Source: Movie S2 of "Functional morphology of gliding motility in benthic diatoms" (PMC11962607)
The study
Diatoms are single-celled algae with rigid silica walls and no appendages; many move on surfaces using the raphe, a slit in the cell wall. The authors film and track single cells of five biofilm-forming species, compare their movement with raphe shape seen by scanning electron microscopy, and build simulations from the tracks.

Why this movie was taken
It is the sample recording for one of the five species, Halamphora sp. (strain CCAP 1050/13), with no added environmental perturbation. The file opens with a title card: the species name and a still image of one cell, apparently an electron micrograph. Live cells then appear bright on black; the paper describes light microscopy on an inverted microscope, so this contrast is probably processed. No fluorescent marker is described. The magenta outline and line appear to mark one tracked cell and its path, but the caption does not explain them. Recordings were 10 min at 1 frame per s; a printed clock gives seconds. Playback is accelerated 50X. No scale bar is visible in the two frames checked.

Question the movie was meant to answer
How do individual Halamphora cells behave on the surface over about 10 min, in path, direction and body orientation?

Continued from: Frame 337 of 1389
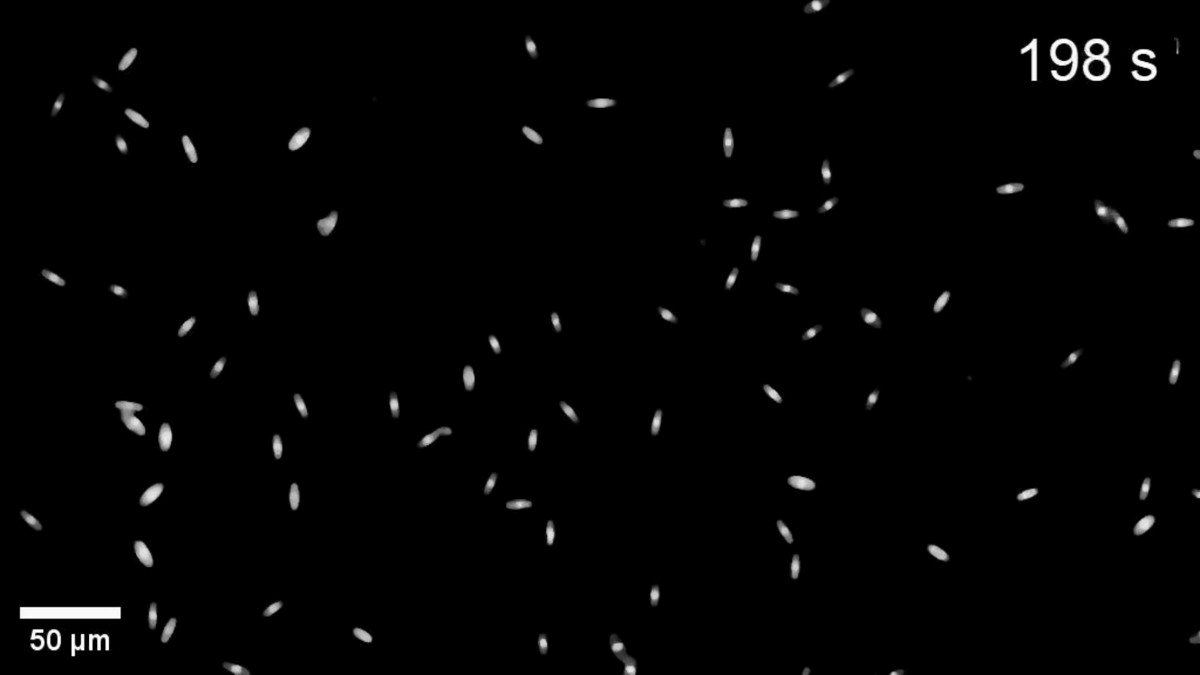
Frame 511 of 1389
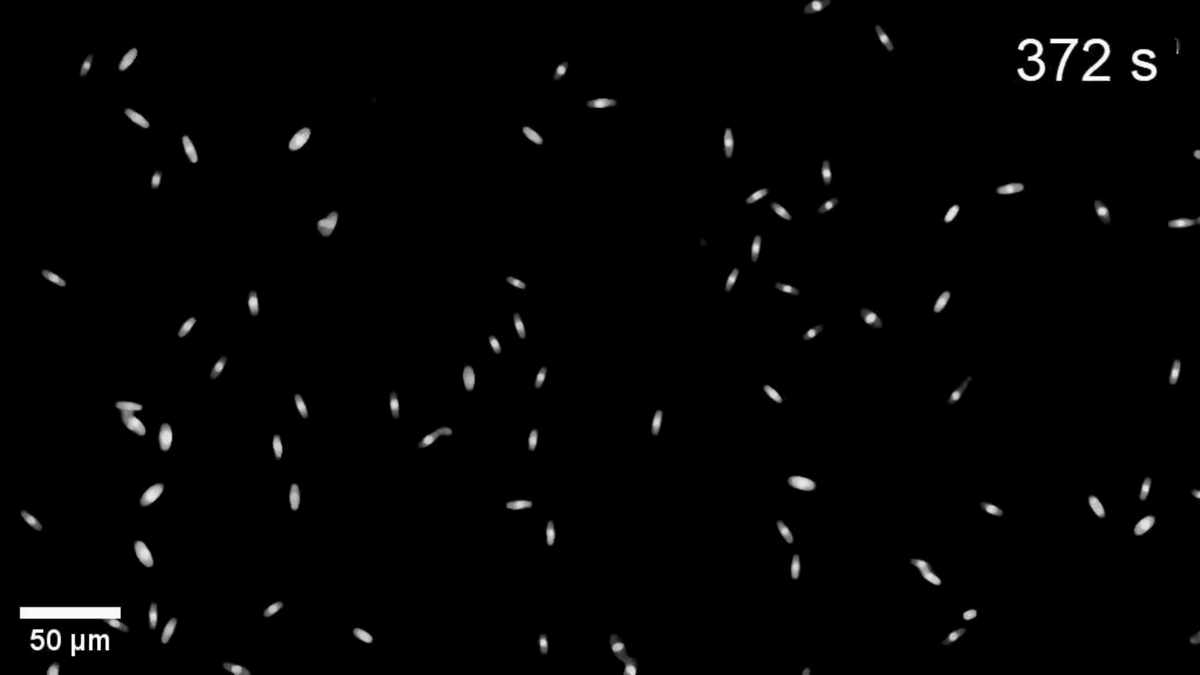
Reversal with a clockwise swing proves to be the usual way *Halamphora* turns sharply. At least six gliders back up between 198 and 372 s without a U-turn, and each turns clockwise, mostly by 40–65° within half a minute on either side. The long runner does so at the right-hand edge near 310 s, after bending counterclockwise on its way out. A small cell to its left reverses at about 213 and 315 s and rotates about 190° clockwise altogether, before, during and after its reversals.

One curved raphe driven in both directions should flip the turning sense at a reversal, which fits the long runner but not the small cell. In another raphid diatom, switching between one and two gripping raphe branches sets path curvature (PMC13056149), so a shift of contact is a plausible cause here too.

Long persistence also remains possible, with another cell gliding about 190 µm at 1.1 µm/s, only gently winding past a resting neighbour. One reverser touches two resting cells and leaves rear pole first at over 1 µm/s. When it meets a cell gliding crosswise, that cell swings toward its axis and shifts about 18 µm its way, pushed, dragged or driven by its own motors. Most other cells still have not moved.

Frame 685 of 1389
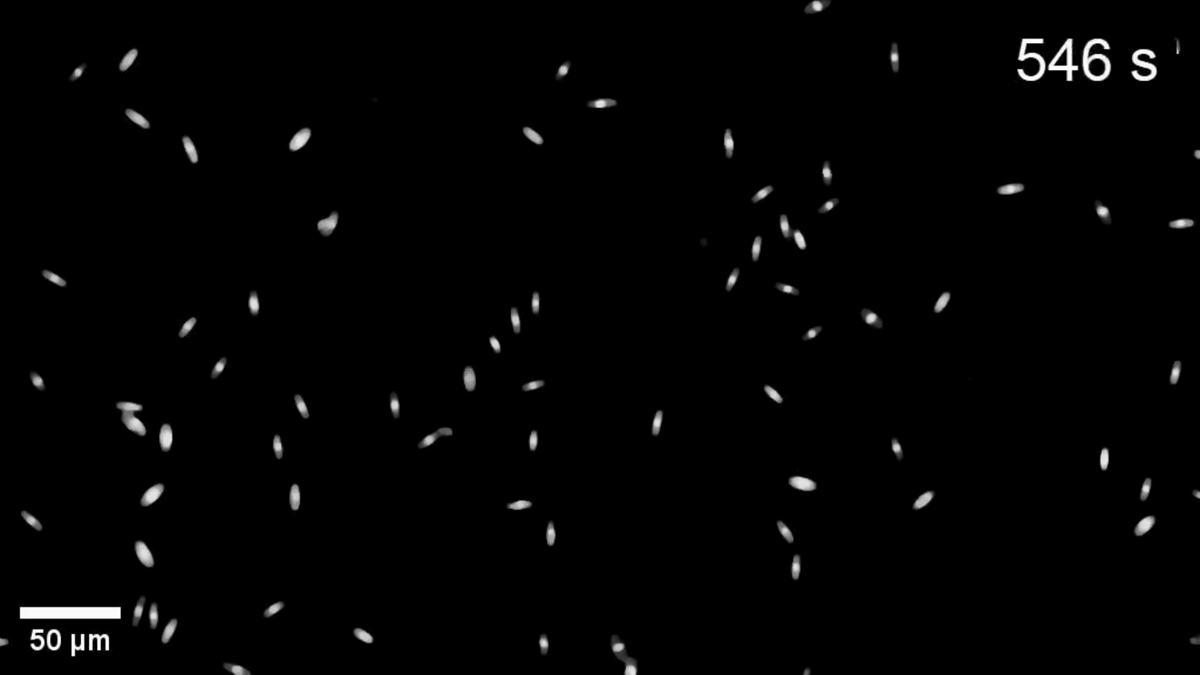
*Halamphora* gliders reverse by swinging onto a new line rather than simply retracing their tracks. The long runner climbs away from the right-hand resting pair at about 1 µm/s. Between 435 and 456 s it backs 7 µm, re-advances 5 µm and backs off again at nearly 0.9 µm/s, giving a V-shaped path. Such dithering suggests opposing motors contesting the direction, and its axis swings about 80° clockwise around this time. A smaller cell to its left, at about 0.5 µm/s, reverses again near 477 s and turns clockwise by about 115° overall. Another cell at the left edge keeps a counterclockwise arc of over 100 µm, so runs and reversals turn differently.

Contact also redirects cells, and here the turn is counterclockwise. One glider meets a resting cell at about 420 s, swings about 80° with its lower pole still against it, and leaves other pole first. It overlaps a second neighbour from about 510 s and backs off by 546 s; that neighbour, already creeping beforehand, turns and shifts about 7 µm. The first neighbour stays put.

Two gliders also join. They meet at about 390 s, travel nearly 80 µm as one broad body at about 1 µm/s, and part at about 474 s. The longer one swings about 100° counterclockwise and glides off upward. Rigid cells can thus move together, by pushing, mucilage or shared direction.

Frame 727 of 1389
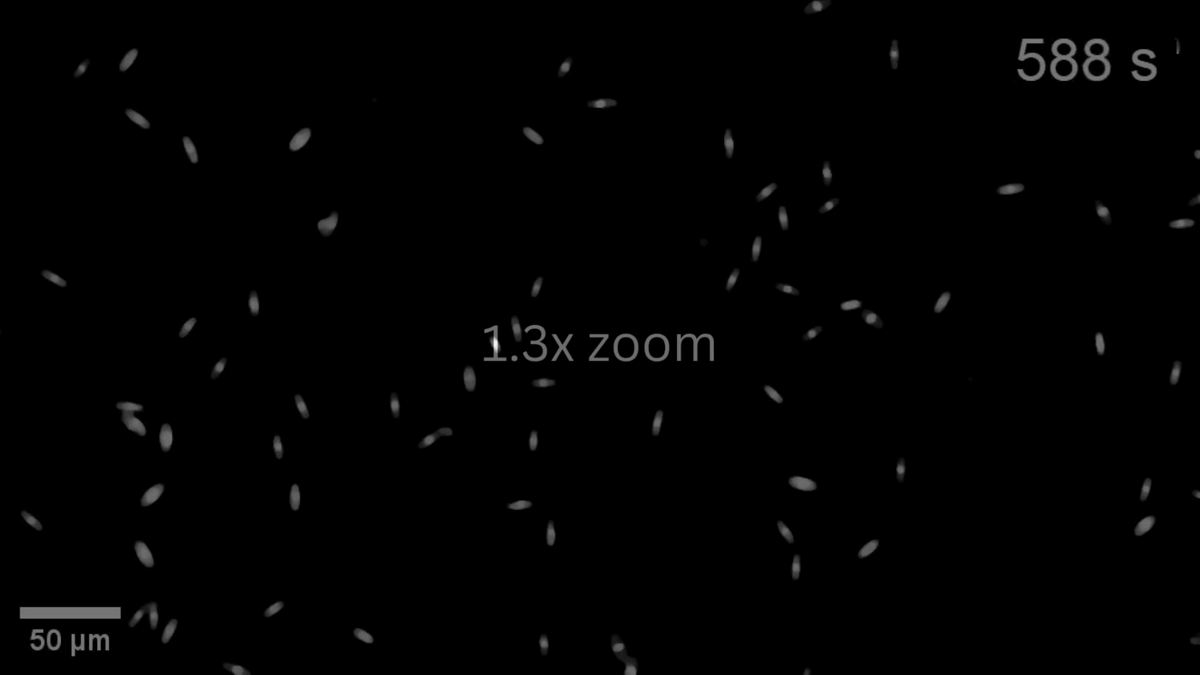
Contact now stops a *Halamphora* cell's advance without stopping its turn. The glider that backed out of the dense group travels at just over 1 µm/s, rotating counterclockwise even in open space, and returns to the resting cell it met at about 420 s. Touching it at about 579 s, it nearly stalls. Within the next 9 s it swings about 45°, most of this in a single 3 s snap, ending roughly 50° off its former line. The resting cell does not visibly move, so it probably acts as a firmly stuck obstacle while the glider's motors keep pulling off-centre and pivot it. It turned the same way at their first meeting.

The larger reverser keeps backing off for about 37 µm at 0.9 µm/s, now nearly straight, so its reversal is sustained and its turning was a transient phase. The smaller one, still rotating clockwise, slows and stops near 582 s. In the lower-left cluster a slow cell glides away from an upright neighbour, then reverses at about 576 s with a clockwise swing and heads back toward it. At far right, another glider covers about 55 µm at 1.3 µm/s, tilting only slightly. Most cells remain idle.

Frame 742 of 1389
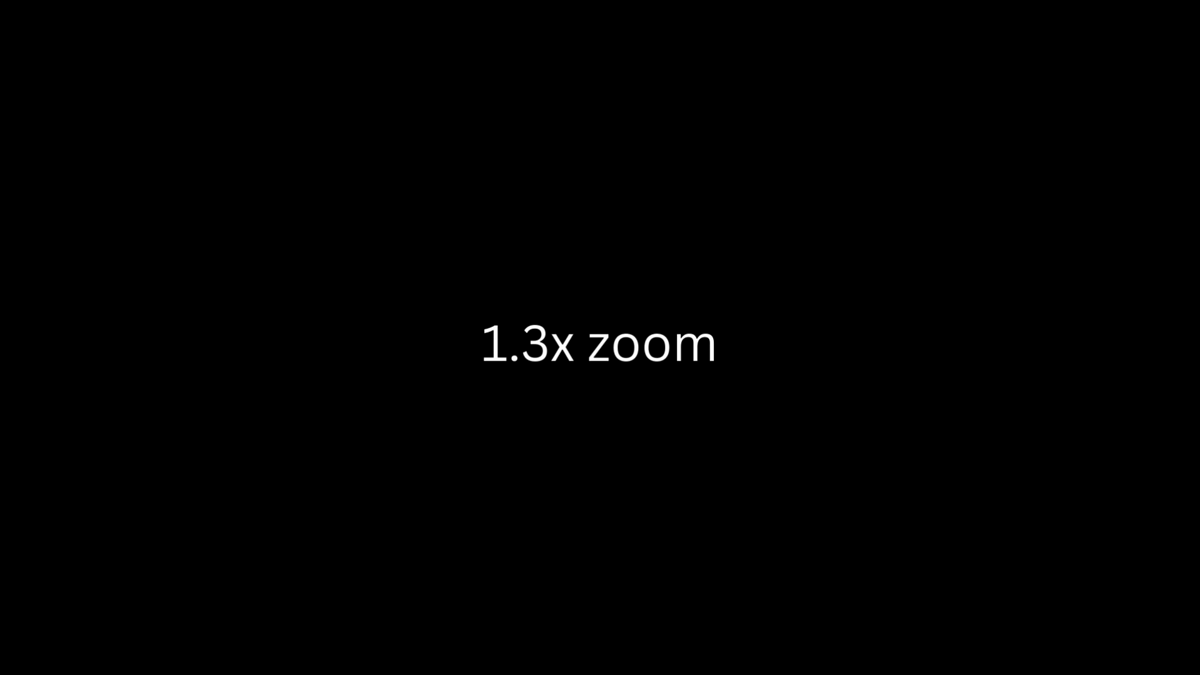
At least four *Halamphora* cells keep their motors running to the end of the 600 s recording. At far right, the fast glider covers about 16 µm in 12 s, keeping its 1.3–1.4 µm/s pace almost along its long axis. The larger reverser advances lengthwise at about 0.7–0.8 µm/s. The smaller one has reversed once more: it backs up about 4 µm along its recent path and still turns clockwise, so the clockwise swing again accompanies a change of direction.

The glider that pivoted against a resting cell shifts only a few micrometres and now lies close against it, with no escape or reversal seen; contact probably still hinders it. In the lower-left cluster, the cell that turned back closes the remaining gap and meets its upright neighbour again, forming an inverted V.

Most cells remain idle, so activity stays uneven between individuals. The black title card only introduces a magnified view, so it tells nothing about the cells.

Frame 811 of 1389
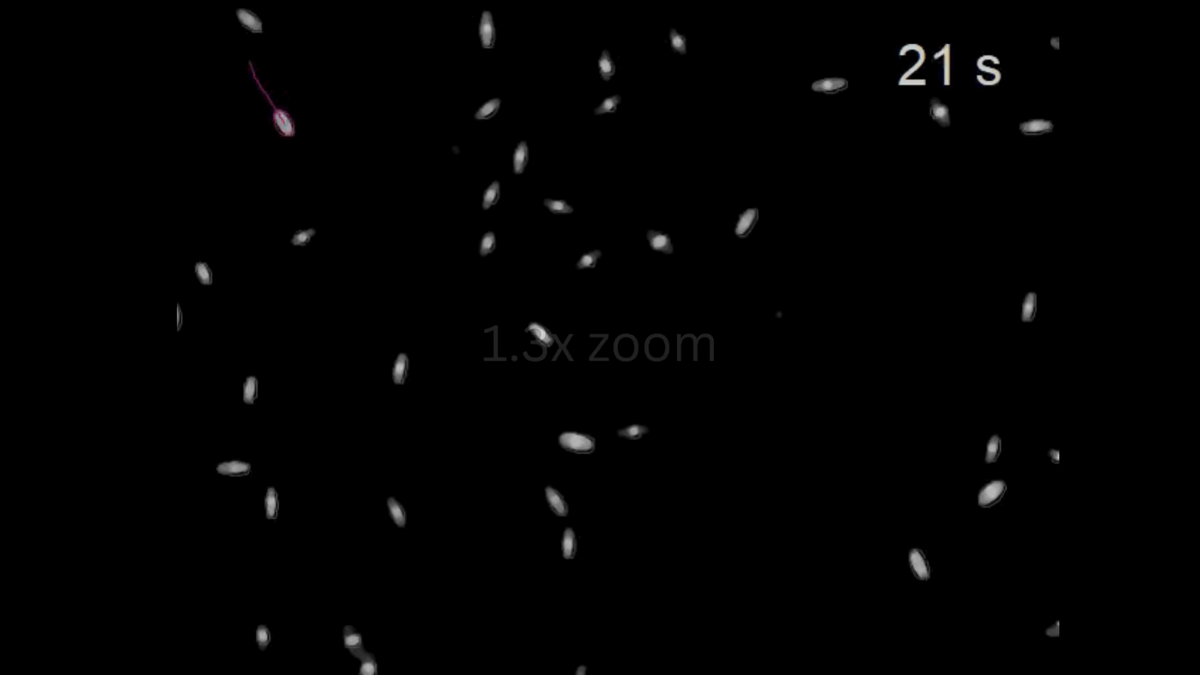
At least six *Halamphora* cells glide on while most neighbours stay put. The clock has restarted, and this magnified view probably replays the opening of the same recording, so it is not new behaviour after 600 s. Between 9 and 21 s the tracked cell at upper left advances about 1.4 body lengths, and its overlaid path shows a similar mean pace since the start. It leads with one pole, and the path bends slightly counterclockwise as the body stays nearly aligned with it. Sustained pull along a curved raphe would explain this, though so short an arc cannot exclude uneven traction.

A longer cell at lower right travels more than a body length, close to its own axis. Near the centre, a small cell slides about one body length away from a larger neighbour it almost touched, and another leaves its upright neighbour. Neither neighbour visibly moves, so either the cells were not strongly stuck together or the gliders' traction overcame any bond.

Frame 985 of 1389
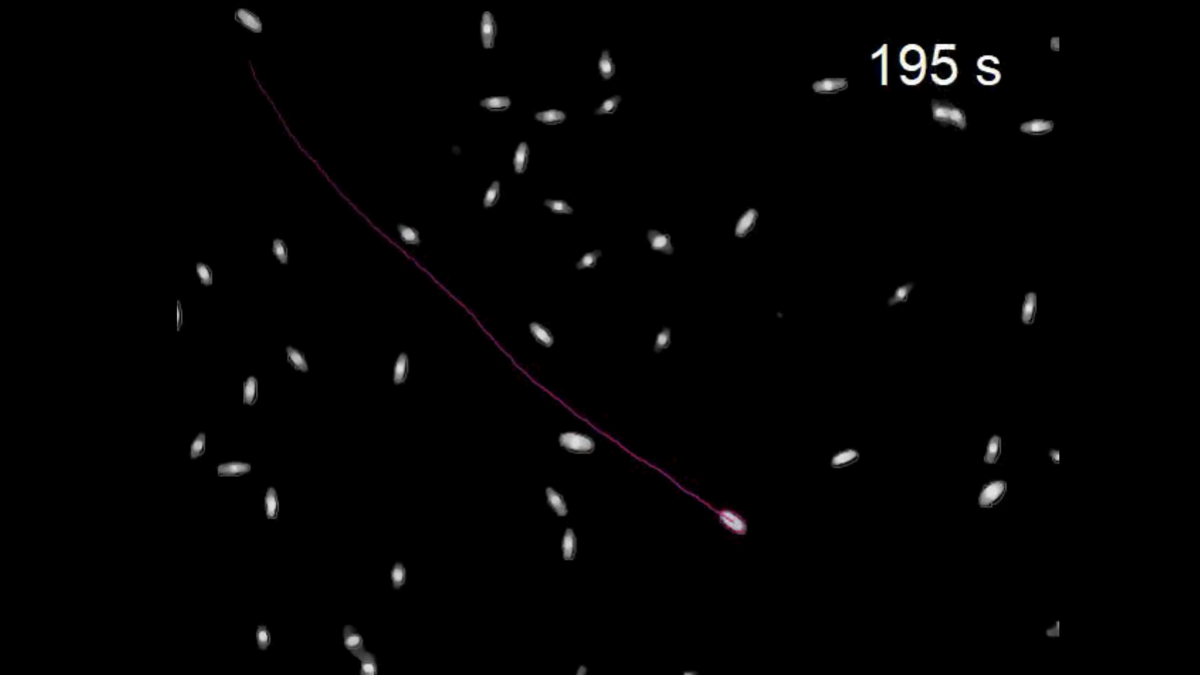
The tracked *Halamphora* cell holds one direction for the whole interval, covering roughly 17 body lengths in 174 s without a pause or reversal. Its pace stays within about 10%, so its net traction is very even. This is the long runner already described, seen again in the replay. Its path bends counterclockwise by about 25° overall, but with a brief clockwise wiggle near 100 s. A fixed curved raphe under steady pull should not produce that, so attachment or traction along the slit probably varies. It skims a broad resting cell at about 138 s without slowing.

A second cell runs for a time roughly parallel to the tracked path, about two minutes later but some 7 µm to one side. That is about half a body length, so guidance by mucilage deposited along the path is unlikely; the two may simply share a heading.

Contact matters elsewhere. A small glider at upper centre meets a resting cell near 108 s and leaves about 55° clockwise of its approach, while its neighbour barely shifts. A larger cell entering from below swings about 40° counterclockwise and then 40° back in open space. A steady run can therefore turn either way, probably as the gripping part of the raphe changes.

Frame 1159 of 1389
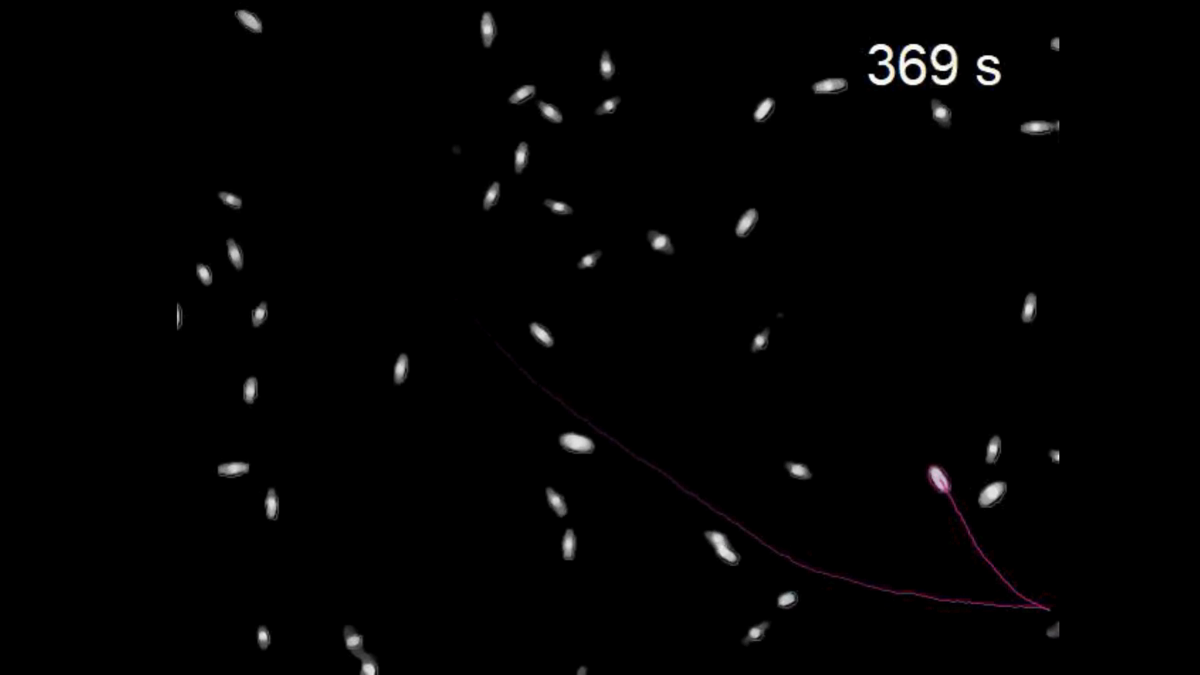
The tracked *Halamphora* cell reverses its net traction, turning one long run into a sharp V. It glides at about 0.1 body length per second, bending counterclockwise by roughly 25–30° until it reaches the edge of view near 310 s. By 339 s it is backing away at nearly the same speed, about three body lengths along a new line, with its axis turned clockwise. Most of the body stayed visible at the edge in the earlier wide view, and it made no U-turn, so its former rear pole now leads. This is the longer reverser already described.

The flip in turning sense suits one curved raphe driven in both directions. The return arc is tighter, however, so which part of the raphe grips, or how strongly, probably changed too.

The cell that ran parallel to the tracked path has steadily diverged to about 30 µm from it while gliding about 14 body lengths, so it does not follow the track.

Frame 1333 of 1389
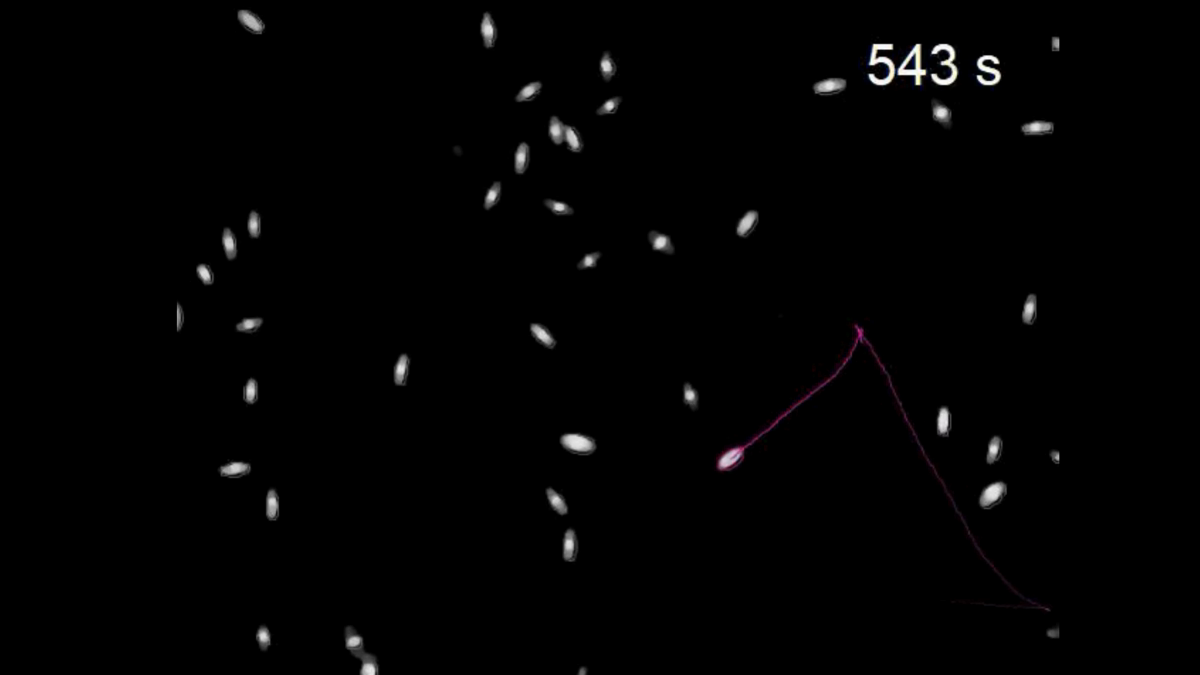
The tracked *Halamphora* cell reverses a second time, this time fully in view and only after hesitating. It climbs almost straight to about 435 s, backs 7 µm, pushes forward 5 µm again and leaves for good from about 456 s, with its former rear pole leading. In another raphid diatom, reversals are thought to reflect a tug-of-war between motor complexes (PMC13056149), which this dithering would fit. Its axis turns clockwise by about 85°, mostly within a minute, then stays nearly fixed. Its pace falls from about 0.09 to 0.07 body lengths per second.

The fresh path also bends clockwise, as the previous return did. Backing along one fixed arc should have flipped the sense, so this reversal weakens the single-curved-raphe reading. Weak traction at the switch probably lets the cell pivot about a few attachments, perhaps as different raphe branches take over.

Near the right edge a broad moving body proves to be two cells. They met at about 390 s and travelled together for about 80 s before parting at 474 s. The longer one then swings about 100° counterclockwise, keeps the same pole in front and glides up across the tracked cell's earlier return route. Mutual adhesion or pushing could have held the pair together, and their separation probably freed the pivot.

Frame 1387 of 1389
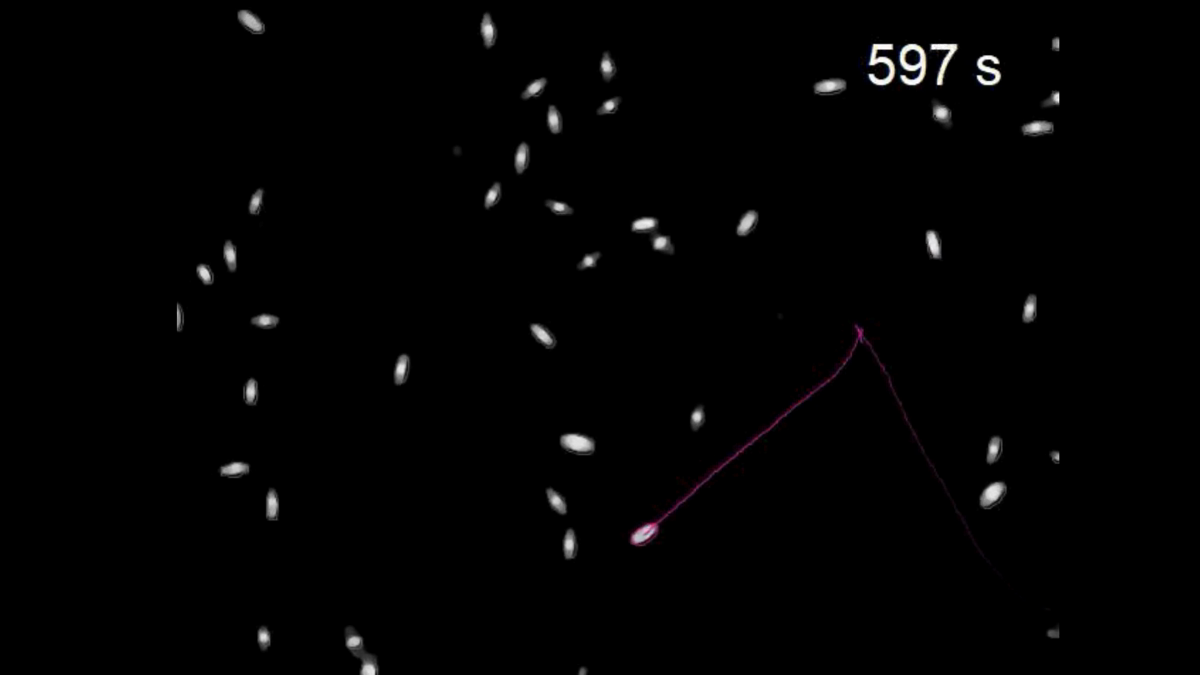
The tracked *Halamphora* cell keeps its net traction steady to the end of the recording. It covers nearly four body lengths in 54 s on an almost straight line, lengthwise, at the same 0.07 body lengths per second. Its sharp turn was therefore confined to the period around the reversal, and a curved raphe need not give a curved path.

The small cell above it advances just over one body length, then backs up after about 579 s, rotating clockwise by some 30–35° throughout. This is the smaller reverser's last reversal, seen again.

A glider leaving the upper group turns counterclockwise, meets a resting cell near 579 s and swings to about 50° off its line within 9 s, replaying the earlier pivot. Its motors probably keep pulling off-centre against a firmly attached neighbour.

Overall, individuals here combine lengthwise runs, reversals with a clockwise swing, contact pivots and prolonged rest. Raphe shape probably guides motion, but shifting attachment probably sets much of the turning.

